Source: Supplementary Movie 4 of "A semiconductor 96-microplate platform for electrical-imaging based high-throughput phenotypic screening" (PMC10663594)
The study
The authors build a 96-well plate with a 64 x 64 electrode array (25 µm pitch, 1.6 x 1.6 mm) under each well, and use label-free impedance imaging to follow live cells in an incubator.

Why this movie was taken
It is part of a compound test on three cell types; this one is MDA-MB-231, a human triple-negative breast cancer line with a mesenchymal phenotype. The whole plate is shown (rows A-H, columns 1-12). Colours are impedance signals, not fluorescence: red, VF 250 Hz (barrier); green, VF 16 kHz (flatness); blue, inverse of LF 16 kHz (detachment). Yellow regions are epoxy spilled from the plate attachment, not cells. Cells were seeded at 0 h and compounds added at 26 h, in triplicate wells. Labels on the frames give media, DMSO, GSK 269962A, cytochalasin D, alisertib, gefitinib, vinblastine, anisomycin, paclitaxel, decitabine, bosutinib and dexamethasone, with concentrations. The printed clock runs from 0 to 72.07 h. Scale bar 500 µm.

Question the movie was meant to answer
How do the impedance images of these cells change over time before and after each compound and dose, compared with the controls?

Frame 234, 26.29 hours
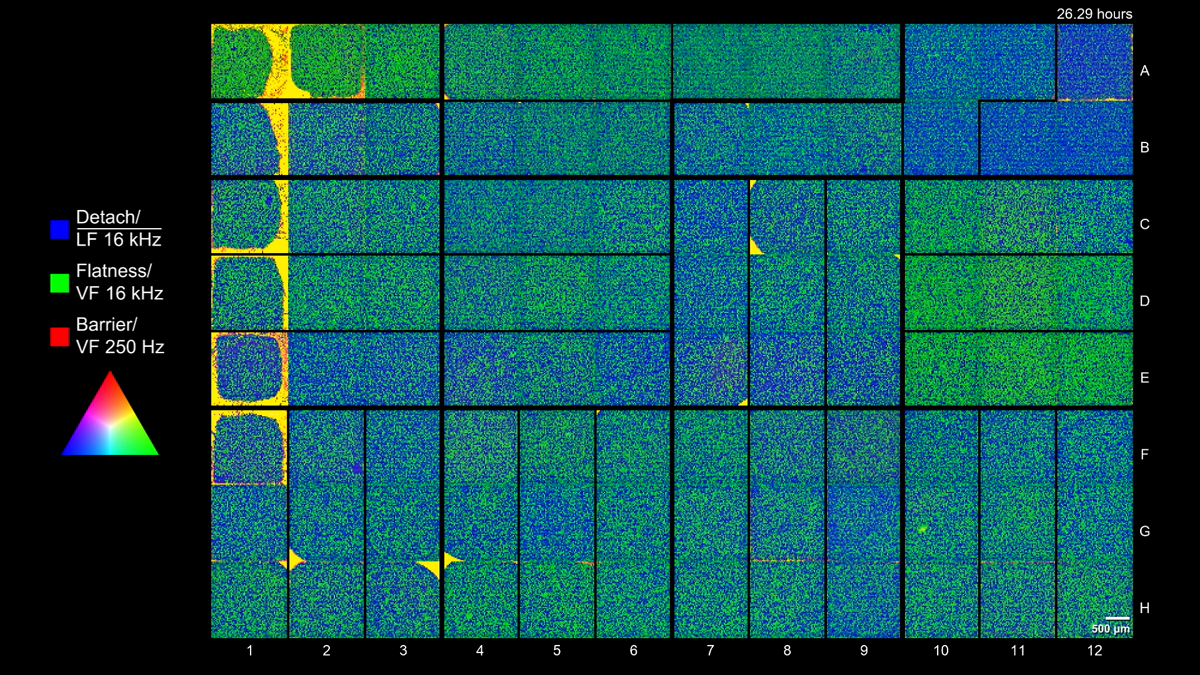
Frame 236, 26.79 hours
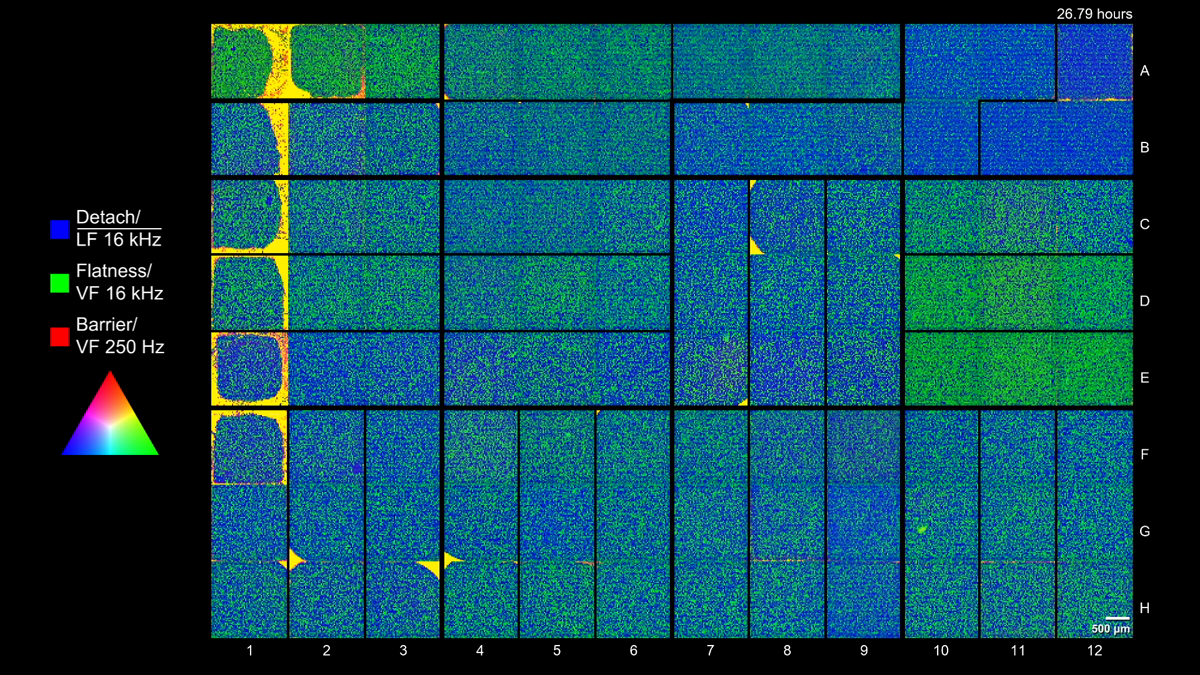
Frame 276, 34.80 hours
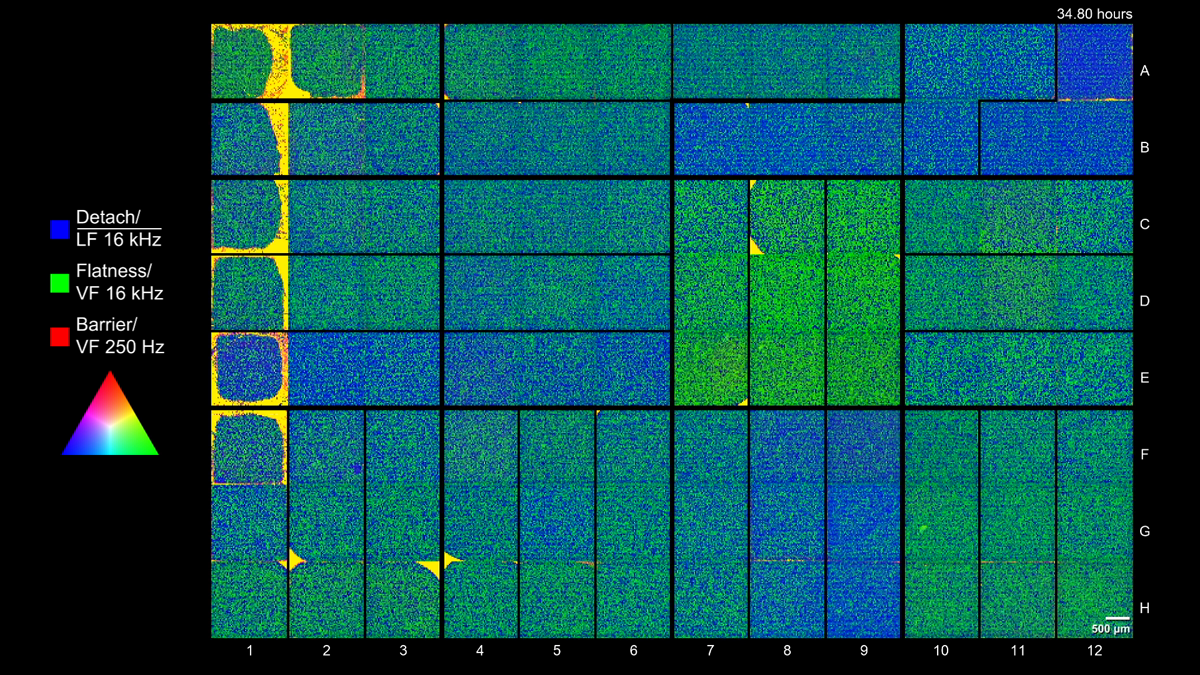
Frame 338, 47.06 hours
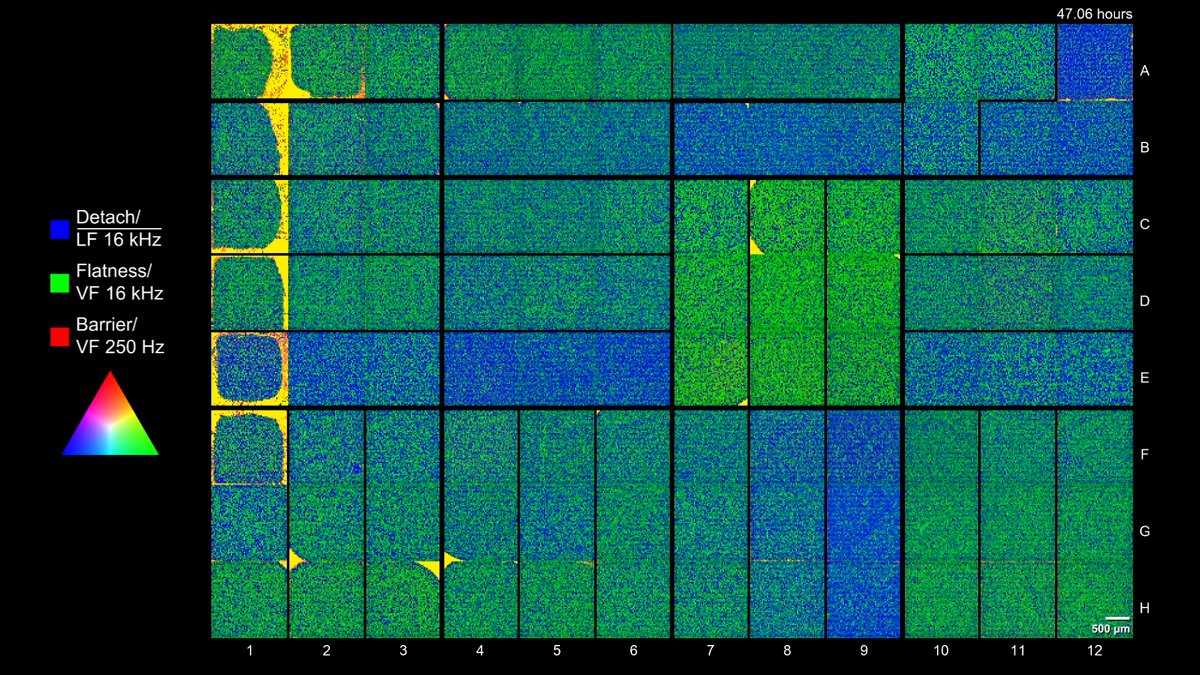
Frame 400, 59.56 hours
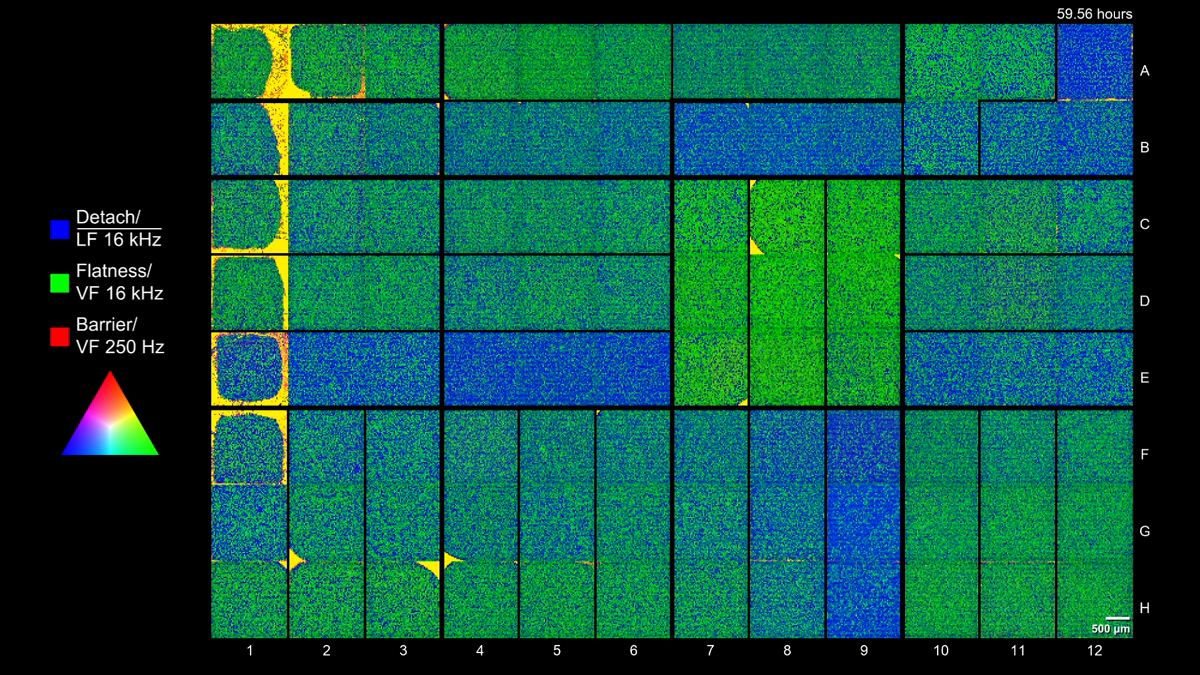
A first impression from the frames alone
Vinblastine cells retract, then become the flattest on the plate for about 40 h; paclitaxel cells do not. Seen: flatness falls within 15-45 min of dosing, turns up from about 27.3 h, rises steeply to about 32 h, and stays high to 72 h at all three doses. Paclitaxel wells never enter this state. Established: both drugs arrest mitosis, and both have been reported to release GEF-H1 and drive RhoA contraction, so neither process alone separates them. Microtubule loss is also known to enlarge focal adhesions. Inference: these cells pass from an acute contractile phase into a lasting, non-polarised spread state that requires loss of the microtubules themselves, such as loss of adhesion turnover or of the elongated shape. The biphasic course could be a label-free signature separating depolymerisers from stabilisers in mesenchymal cells.

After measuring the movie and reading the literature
Vinblastine breast cancer cells shrink, then spread and stick
In all nine wells of breast cancer cells given vinblastine, the cells cover less of the sensor for about an hour and then cover more of it and sit closer to it for two days; the paper's own supplementary figure already plots this.

The mechanism cannot be tested with these data: there is one depolymeriser, one taxane, one MDA-MB-231 plate, and no microscopy of tubulin, actin or adhesions. What can be tested is the course itself.

That course is real. In 9 of 9 vinblastine wells green falls to 0.67-0.82 of its start within about 1.3 h, recovers by 28-31 h on the clock and later peaks at 1.16-1.41. DMSO moves far less. Crops show the covered pattern breaking into spots and then filling in.

Its meaning differs from the first reading in two ways. First, the dip is mainly lost area: covered pixels fall from 73% to 35% at 1 µM while green inside them hardly changes. It is not specific. All nine paclitaxel wells dip (0.82-0.89), and so do wells given a ROCK inhibitor, cytochalasin D, alisertib 10 µM and gefitinib 50 µM, so area loss alone does not prove contraction. Second, the long green state is mostly area (93%) and loss of the blue, inverse-attachment signal (95 to 27), with a smaller gain in green.

The paper's traces agree. Cell-masked flatness spikes to about +45-80% in the first hours and settles near +15-40%, a level also reached by cytochalasin D 1 µM and paclitaxel 0.01 µM; attachment rises to about +175-190% near 36 h; confluence dips and then reaches 85-90% (masking). 'Flattest for 40 h' is therefore a product of the composite display.

Late separation from paclitaxel is good but not complete: 9 of 9 wells by absolute green, from a greener start, and 7 of 9 by ratio to start; dexamethasone 2 µM also reaches 1.18-1.23.

The full course repeats in neither other compound movie. A549 shows the early rise without a dip, though dosing brightened all its wells, and its attachment gain is later lost. MDCK shows no such course by eye.

Cause is inferred. In MDA-MB-231, nocodazole rounds cells within 30 min through GEF-H1 and RhoA, which fits the dip. Adhesions enlarge after nocodazole in fibroblasts but disappear in MDA-MB-231, so the lasting attached state has no tested explanation.

The source paper plots all of this and states, for A549, that time courses separate vinblastine from paclitaxel. Its screen also places vincristine, combretastatin A4 and MMAE in a flatness-raising cluster, with non-tubulin drugs alongside. What remains is why attachment rises so far, and lasts, in this line. I score it low.

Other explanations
1. Mitotic arrest, then slippage into large flat cells. For: slippage is described for microtubule poisons (abstracts only). Against: the rise is under way 1-5 h after dosing, too soon for most cells to cycle, and paclitaxel should act alike. About 20% as main cause of the late state; untested.
2. Display effect: green dominates because blue is lost. Supported for the words 'flattest for 40 h' (a check v). Does not explain the area change. About 5% for the whole effect.
3. Medium change at dosing. DMSO dips slightly in green and about 62 -> 56% in plotted confluence. Explains a small part of the dip.
4. Plate position and starting density. One block per drug, greener before dosing, not randomised; row E wells of several drugs dip most. Neighbouring blocks do not share the later rise. About 5-10%.
5. A depolymeriser class effect. Untestable here with one depolymeriser and one taxane. In the A549 screen vincristine, combretastatin A4 and MMAE are in the flatness-raising cluster 1, but so are a PLK inhibitor and other non-tubulin drugs.

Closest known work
Nearest: PMC10663594 (opened; source) plots the full course and already uses kinetics to separate vinblastine from paclitaxel (A549). Left over: no mechanism for MDA-MB-231.
PMC7399486 (opened): MDA-MB-231, nocodazole 30 min, rounding, smaller area, RhoA via GEF-H1/BNIP-2. Same as the dip, different drug; I saw no 40 h respreading in the passages read.
PMC4272306 (opened): nocodazole 4 h enlarges adhesions in human fibroblasts; different cell and time.
PMC5814157 (opened): destabilisers and stabilisers differ in interphase signalling in breast cancer cells at 2 h; its E-cadherin route does not apply, as E-cadherin was not detected in MDA-MB-231.
Abstracts only: PMC6797797 (colchicine, endothelial mechanics and adhesion), PMC6274067 and PMC5383364 (mitotic slippage).

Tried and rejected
Movie green as flatness: rejected; it mixes coverage with signal, and the masked VF trace peaks early and falls. Dip as vinblastine-specific: rejected; 9 of 9 paclitaxel wells dip, as do wells of several other drugs. Complete late separation from paclitaxel: holds for absolute green (9 of 9) but not for ratio to start (7 of 9). Biphasic course as a general depolymeriser signature: not supported; no dip in A549. Literature searches for an impedance course separating vinca drugs from taxanes returned only the source paper. MDCK judged by eye, as my measure fails on its yellow display; Movie 1 (untreated lines) not opened.

